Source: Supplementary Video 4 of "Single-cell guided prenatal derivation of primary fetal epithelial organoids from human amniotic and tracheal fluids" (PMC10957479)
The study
The authors collect human amniotic and tracheal fluid during ongoing pregnancies, grow epithelial organoids in Matrigel from cells in the fluid, and study their tissue identity and differentiation. Some donors are fetuses with congenital diaphragmatic hernia (CDH), in which the lungs are underdeveloped.

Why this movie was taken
It is part of the characterisation of CDH lung organoids derived from amniotic fluid, after culture in a proximal (airway) differentiation medium, for 14 days according to the methods. It is a single-panel, greyscale, label-free phase-contrast movie; there is no fluorescent marker. The organoids are hollow, with a lumen inside the epithelial wall. No clock or scale bar is visible in the frames supplied. The paper's high-speed recordings of such organoids used about 178 frames per second, a x20 objective and a x1.5 magnifier; that this file (177 frames) was recorded this way, and its playback speed, are not stated.

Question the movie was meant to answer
Is there any movement at the inner surface of the organoid wall or in the lumen, and if so, where and of what kind?

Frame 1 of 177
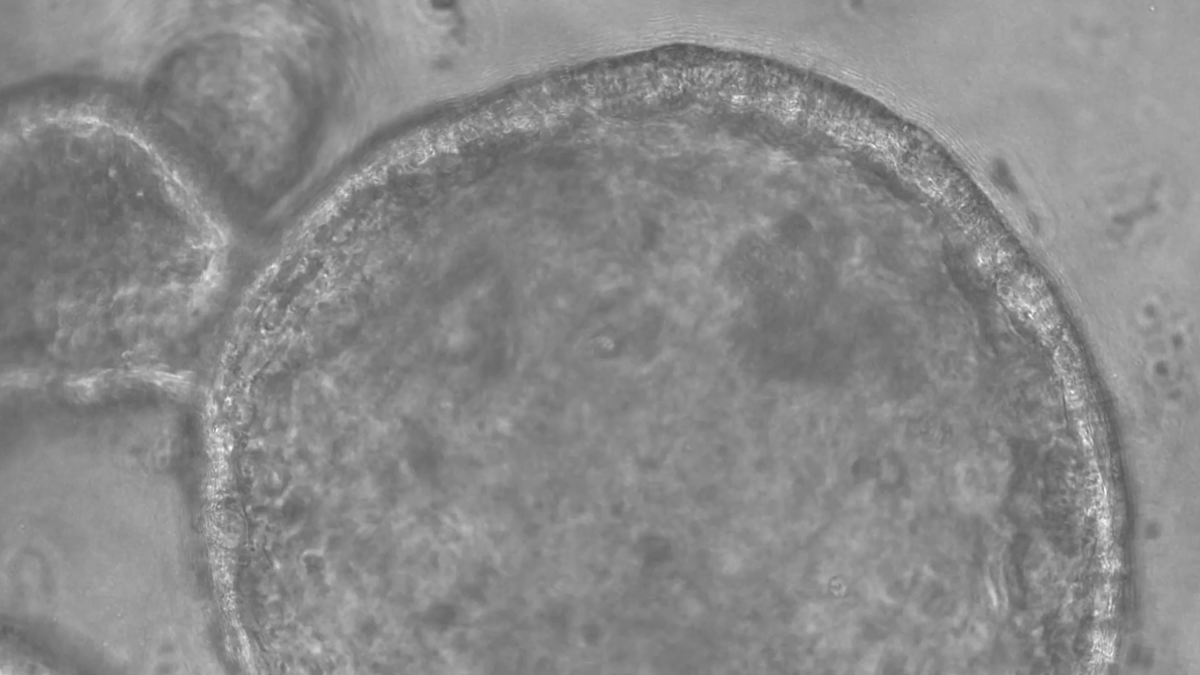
The organoid is a closed epithelial cyst grown from fetal lung progenitors shed into amniotic fluid, then pushed toward an airway fate. In Matrigel such cysts usually face their basal side outward to the matrix and their apical side inward, so any cilia or secreted mucus should end up in the lumen. In airway epithelium generally, basal cells give rise to secretory and multiciliated cells. Each multiciliated cell carries many dynein-driven cilia that beat around ten times per second and move fluid and mucus, while ion transport draws in the water that keeps a cyst inflated. The movie tests whether CDH-derived cells have built such working machinery, which only motion can show.

At present the large organoid is well expanded, with a continuous wall and smooth outer contour, consistent with a sealed, fluid-filled epithelium; smaller organoids press against its flank. The wall is uneven in thickness, and its inner border is rough and granular, which could reflect bulging apical cell surfaces, cilia or adherent mucus. The mottling across the interior probably combines luminal material with out-of-focus cells of the overlying and underlying wall, and the few small refractile bodies may be shed cells or debris. Individual cilia are not resolved, and one still frame cannot establish beating or flow.

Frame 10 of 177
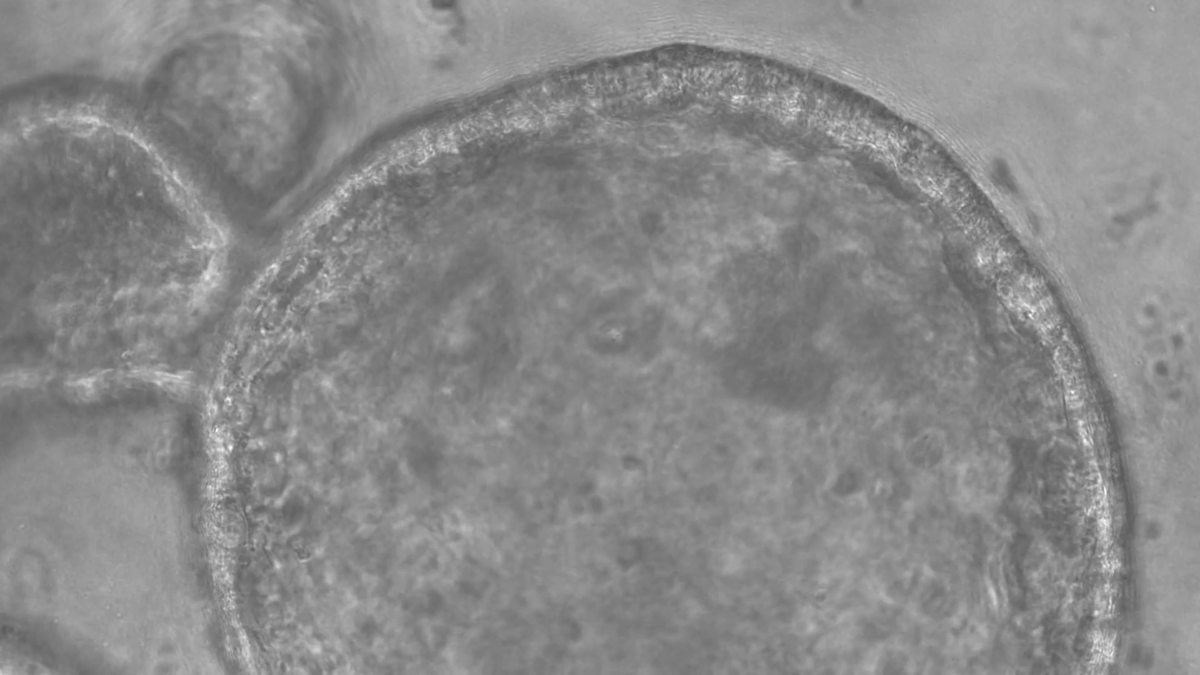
The fluid in the organoid's lumen is circulating: the large mass of suspended material shifts away from the top of the dome, its trailing end lagging so that it stretches or shears, while the outer wall and the outlines of the neighbouring organoids stay in place. That rules out stage drift or rotation of the whole cyst. Smaller bodies move differently by position: those beneath the mass drift downward and sideways, while one refractile body near the lumen's centre edges up toward the mass. Together this suggests a clockwise swirl, though the displacements are short. A rounded body, possibly a shed cell, sharpens as it comes into focus, so the motion may also have a depth component.

Thermal jitter would not carry material so consistently. The inner border under the dome and on the mass's side flickers rhythmically, about once every three to five frames, while the wall as a whole stays put. Beating cilia would do this and could drive the swirl, although single cilia are not resolved. Some of the interior mottling is therefore luminal.

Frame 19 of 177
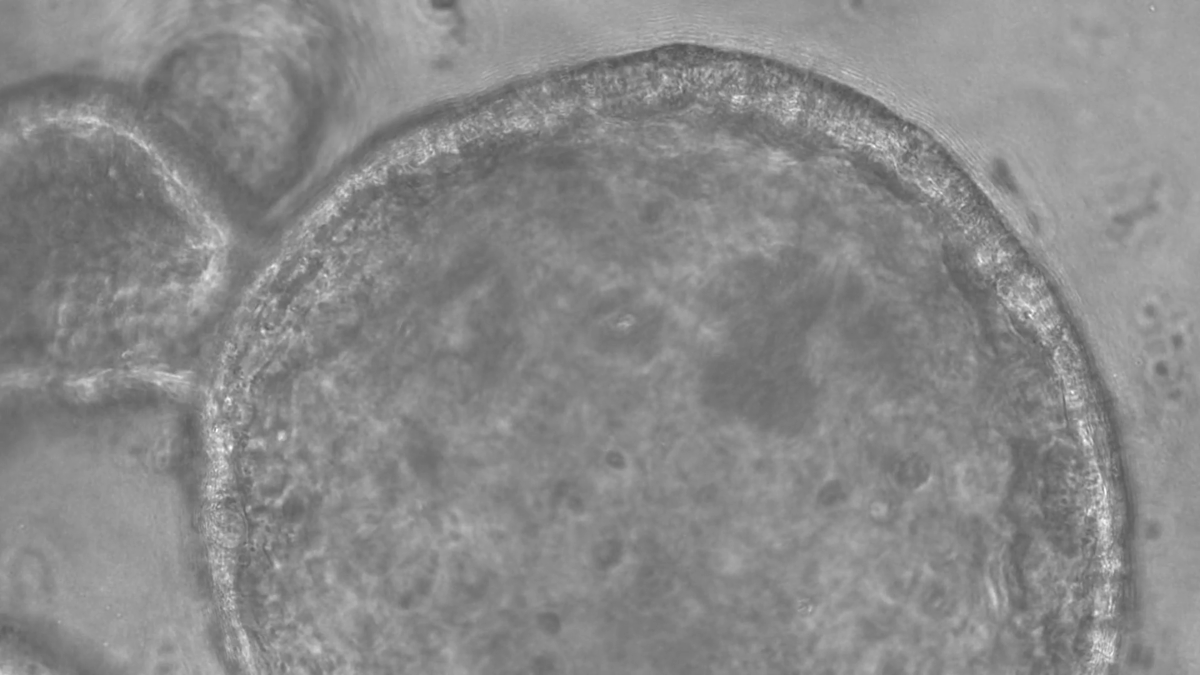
The luminal fluid is turning as a vortex, and the clockwise swirl proposed earlier is now better supported. The mass keeps moving down and inward, bodies beneath it travel toward the opposite wall, and the refractile body on the other side of the centre rises toward the mass. These paths fit a loop centred between the mass and the refractile body, and they advance steadily without reversing, as net transport would. Most mottling near the opposite wall stays put, so it is probably out-of-focus epithelium, but one bright body there rises close along the wall, about twice as far as the small body beneath the centre. The contents of the largest neighbouring organoid drift too, so its lumen is probably stirred as well.

The mass deforms as it goes: its lower part rounds up while the upper part draws into strands. This suggests a soft aggregate, perhaps mucus with cell debris, being sheared by unequal flow.

The inner border keeps flickering rhythmically. Multiciliated cells beating there could sustain such a vortex, although single cilia are not resolved.

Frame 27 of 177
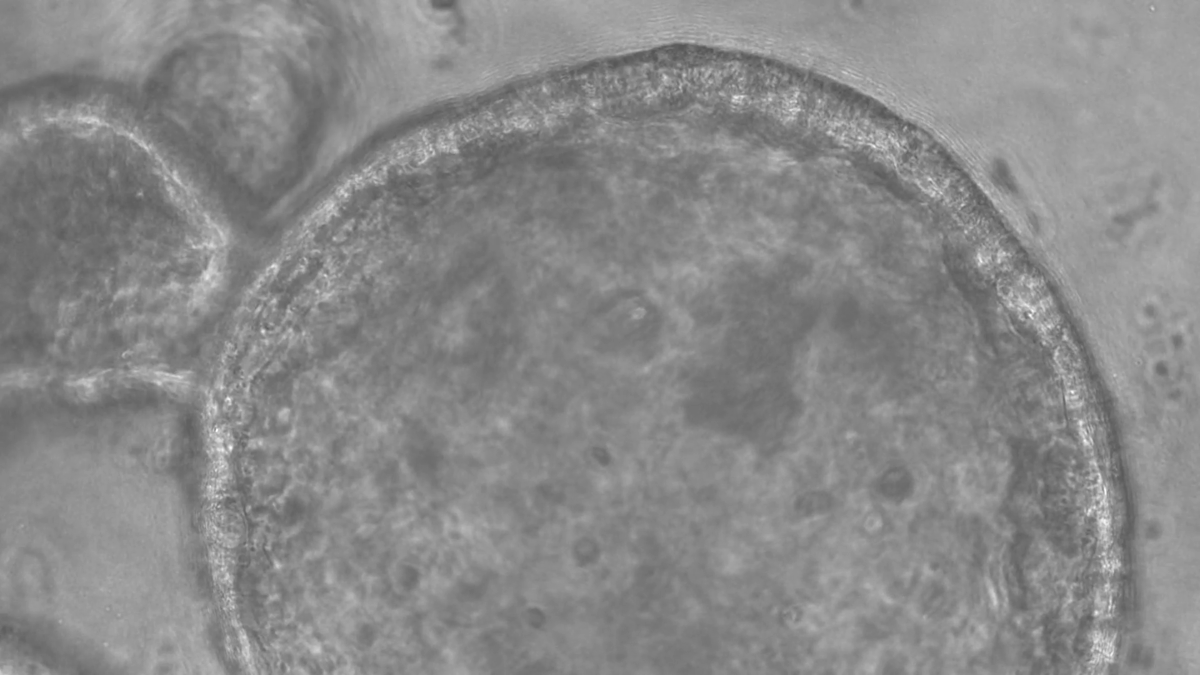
The luminal fluid keeps circulating clockwise, and the return side of the loop is now clearer. The mass moves down and inward and bodies farther out travel the same way, while bodies beneath the centre move across toward the opposite wall, some slightly upward, and the refractile body crosses above the centre toward the mass. The bright body beside the opposite wall climbs on. At this scale viscosity would stop a swirl almost at once, so something must be driving it continuously; beating cilia on the inner surface remain the best candidate.

The contents do not turn as a rigid gel: the mass's upper part thins, and a side clump becomes more distinct as it moves downward. One rounded body sharpens while its neighbour fades, suggesting that the flow also carries material through depth.

The inner border flickers through about two cycles in this interval. At 178 frames per second that would be roughly 36 to 60 beats per second, well above the 6 to 20 reported for human airway organoids [PMC10296877], so this file probably samples time more coarsely than 178 frames per second.

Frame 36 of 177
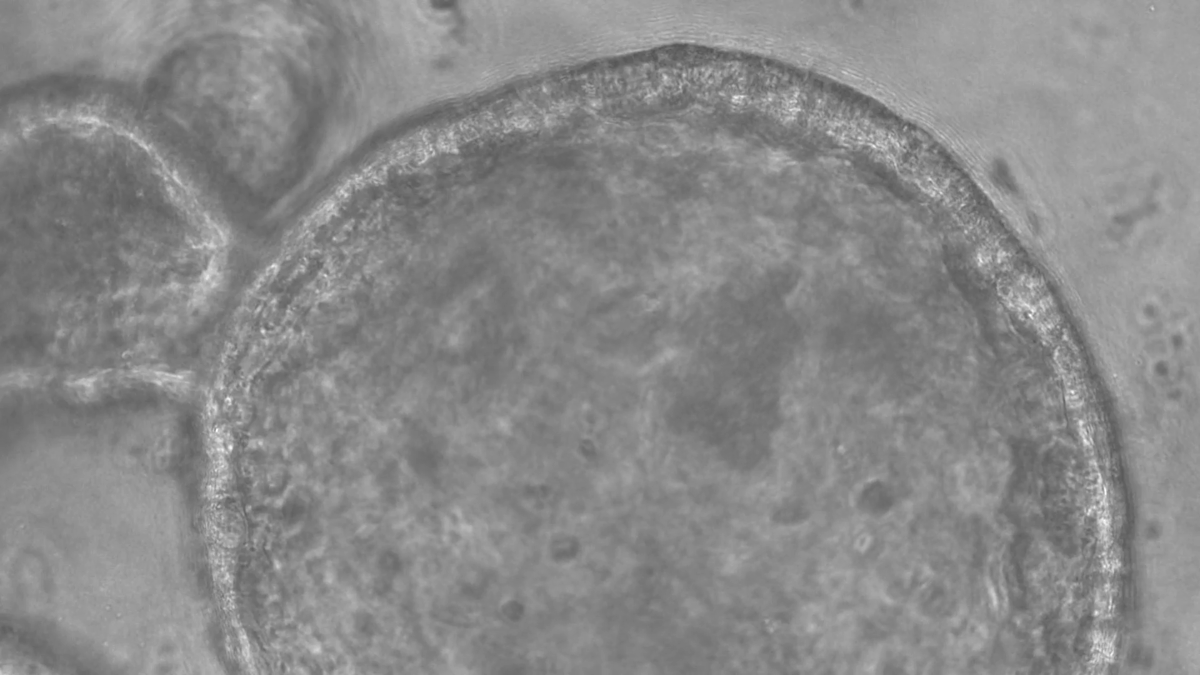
The luminal fluid keeps circulating clockwise without pause or reversal, and its speed now depends visibly on position. Bodies far below the vortex centre sweep toward the opposite wall and slightly upward, covering about one and a half times the distance of a small body close beneath the centre, while the refractile body above it creeps the other way. Flow that speeds up outward fits drive from the epithelial surface, as coordinated cilia would give. The core of a convective roll could look similar, so flow right beside the wall is the better test.

The flow is probably three-dimensional: the refractile body blurs almost out of view, the side clump becomes diffuse, and a small ring-like body sharpens and elongates, perhaps tumbling. The mass moves down and inward, its outline changing only modestly, so it holds together as a soft aggregate for now.

The wall stays in place as a structure, but its inner border under the dome and on the descending side keeps flickering rhythmically, as beating cilia would make it.

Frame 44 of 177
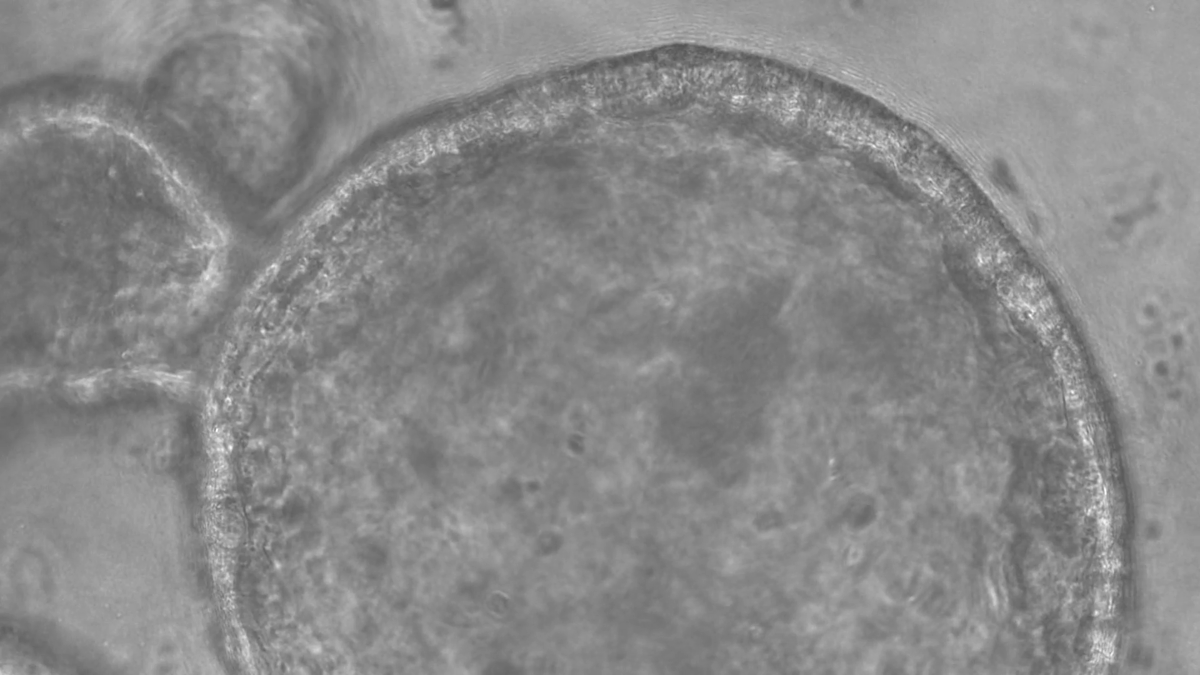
The luminal fluid is still turning clockwise, and the centre of the vortex can now be placed more closely. The refractile body, which had nearly blurred out, is back as a bright patch beside the top of the mass and edges toward it, while a streak just below creeps the opposite way, so the flow reverses between them. Bodies beneath the centre keep moving toward the opposite wall and slightly upward, and those beside it move down and inward, all without a back-and-forth stroke.

The body nearest the centre is still the slowest, but speed does not depend on distance alone, because the ring-like body travels less far than its rounded neighbour. They may lie at different depths in a three-dimensional flow, and several bodies sharpen or blur as they drift.

The mass's lower edge advances farther than its upper tip and grows fainter, which suggests shear plus movement out of focus. The inner border of the wall keeps its rhythmic flicker while the wall itself stays in place, so a ciliary drive is likely, though single cilia remain unresolved.

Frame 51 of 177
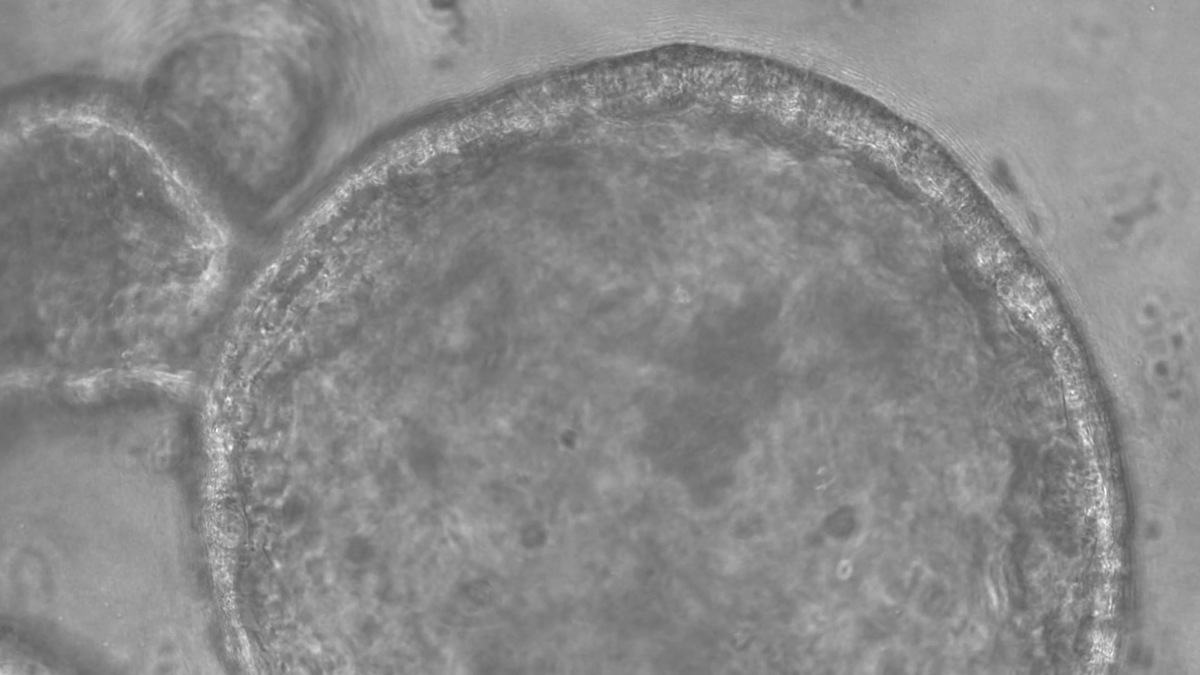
The luminal fluid keeps turning clockwise, and unequal flow is now reshaping the mass. Its lower lobe moves down and inward while its upper tip barely shifts, and a waist is forming between them. This fits shear acting on a soft, probably mucus-like aggregate, though parts leaving focus could also narrow it.

The flow reversal beside the mass persists: the refractile body, seen as a bright patch near the mass's upper end, moves toward it, while the fading streak below creeps the other way. Beneath that boundary, the body nearest the centre moves least, the next about twice as far, and a blurring body farther out farther still. Just inside the dome, tiny particles shoot across toward the descending side several times faster than anything in the core. Fastest flow near the surface is what drive from the surrounding epithelium should give.

All these paths are smooth and one-way, so the contents are carried by net flow. The inner border of the still wall flickers rhythmically beside it, which makes beating cilia the likely motor.

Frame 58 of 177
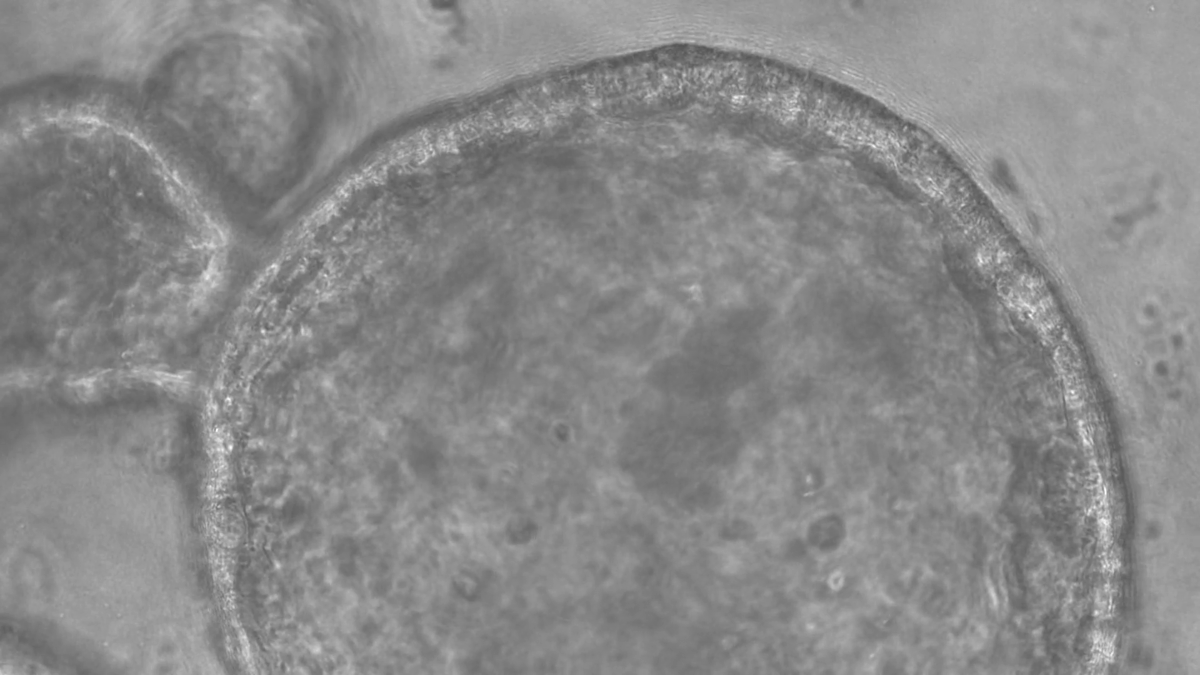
The luminal fluid keeps turning clockwise, and two sides of the loop now show up clearly. The small body just below the centre, which had been moving mainly toward the opposite wall, also rises, as it should on entering the ascending side. The bright patch above the centre travels toward the mass, while the mass and the bodies beyond it move down and inward. Just inside the dome, a soft patch leans along with the flow without being carried off, perhaps mucus tethered to the epithelium.

The mass now looks like two lobes with a pale cleft between them. Both lobes move a similar distance and the upper tip no longer lags, so the mass is not simply being drawn out. It may be soft mucus-like material folding or turning in the shear, or two overlapping clumps at different depths; actual breakage is not shown. The pair of bright specks beside the lower lobe changes appearance and a new body comes into focus beneath the centre, again suggesting motion through depth.

The wall stays in place, but its inner border flickers rhythmically, now on the ascending side as well, consistent with cilia around much of the lumen.

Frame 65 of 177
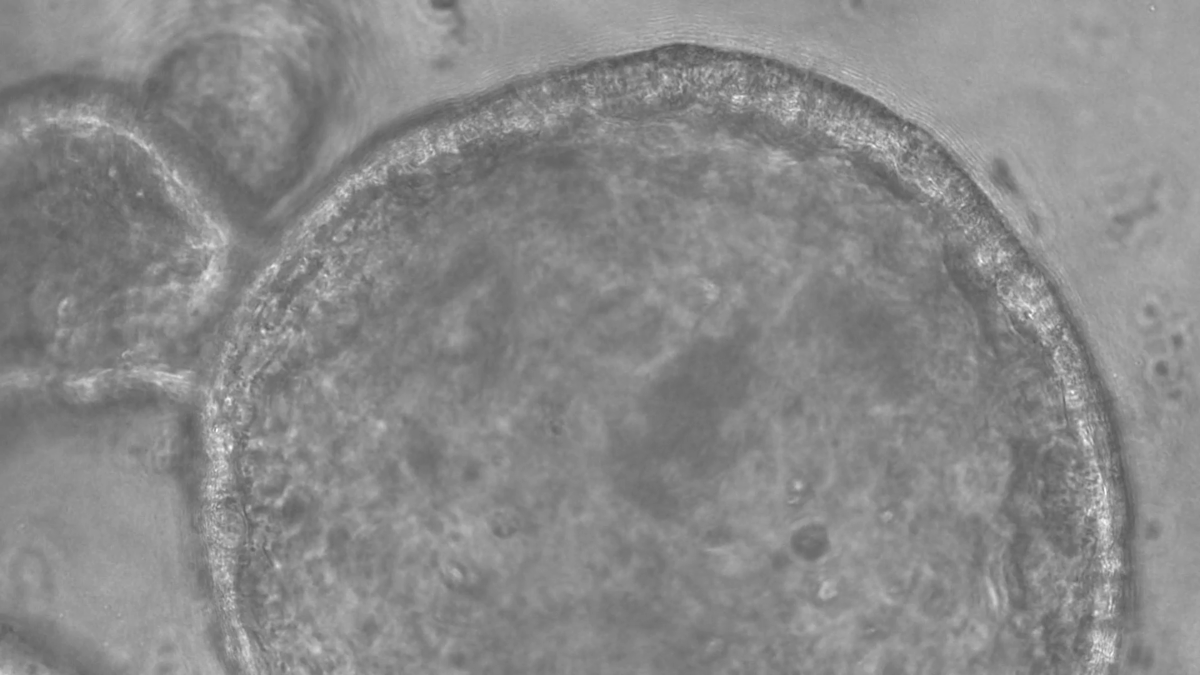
The luminal fluid keeps circulating clockwise at a steady pace, but the mass now looks less divided. The pale cleft between its lobes softens, and the lobes stay joined as they move down and inward. The mass is more likely one soft, perhaps mucus-like aggregate that bends or tilts in the flow, so different parts come into focus. Its lower lobe fades, which also fits tilting or movement through depth.

The rest of the loop agrees: the bright patch above travels toward the mass's side, bodies beyond the mass descend and move inward, and those beneath drift toward the opposite wall and slightly upward. The small body nearest the centre again moves least. The large rounded body sharpens as the ring-like one beside it blurs, so the flow is probably three-dimensional.

The wall keeps its position while its inner border flickers rhythmically, as beating cilia would make it; the strokes themselves are too fine to see here.

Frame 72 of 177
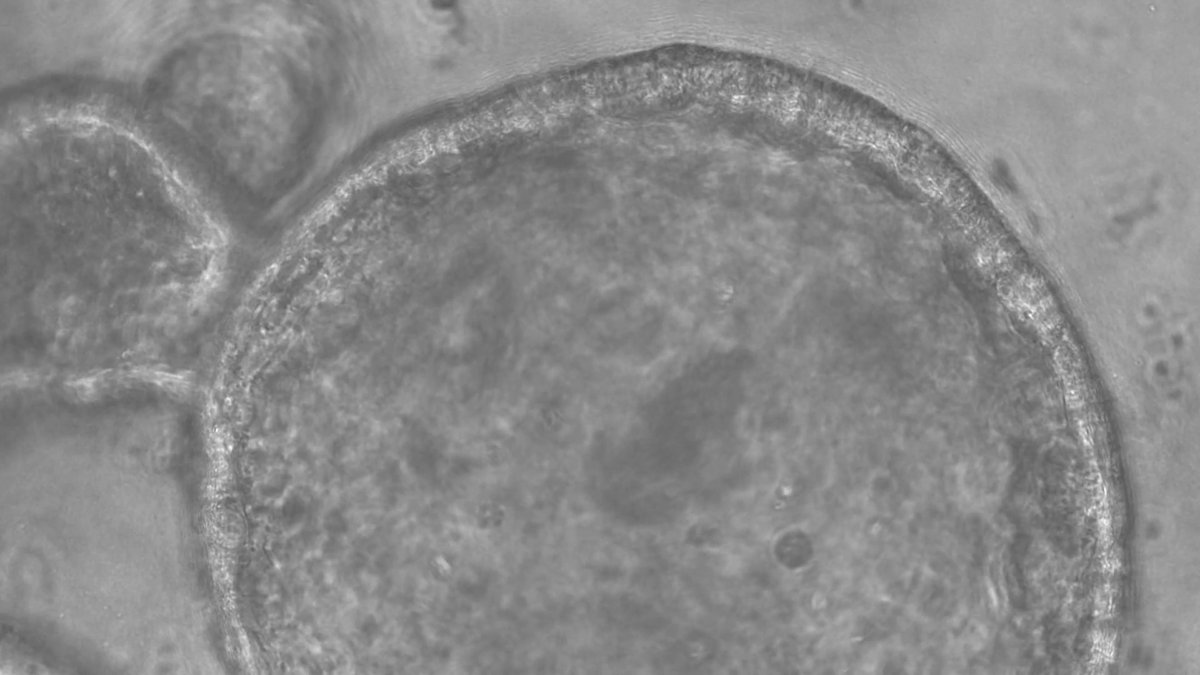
The luminal fluid keeps circulating clockwise, and the mass now turns with it. Its lower end sweeps toward the opposite wall while its upper tip mainly descends, so its long axis becomes more oblique. This is what unequal flow should do to a loosely cohesive aggregate carried around the vortex. The mass also becomes darker and better outlined, including the lower lobe that had faded, so that fading was a focus effect rather than dispersal. Its lobes remain joined, which supports one soft, perhaps mucus-like body that tilts and bends.

The rest of the loop agrees: the bright patch above moves toward the mass's side, the large rounded body travels inward and slightly down, and two small bodies farther along move toward the opposite wall and rise. The body nearest the centre only creeps upward, and the streak beside the mass barely shifts. Close to the opposite wall, another body climbs along the surface more than twice as fast as the body nearest the centre.

The inner border flickers rhythmically all around the visible arc, so cilia remain the probable driver.

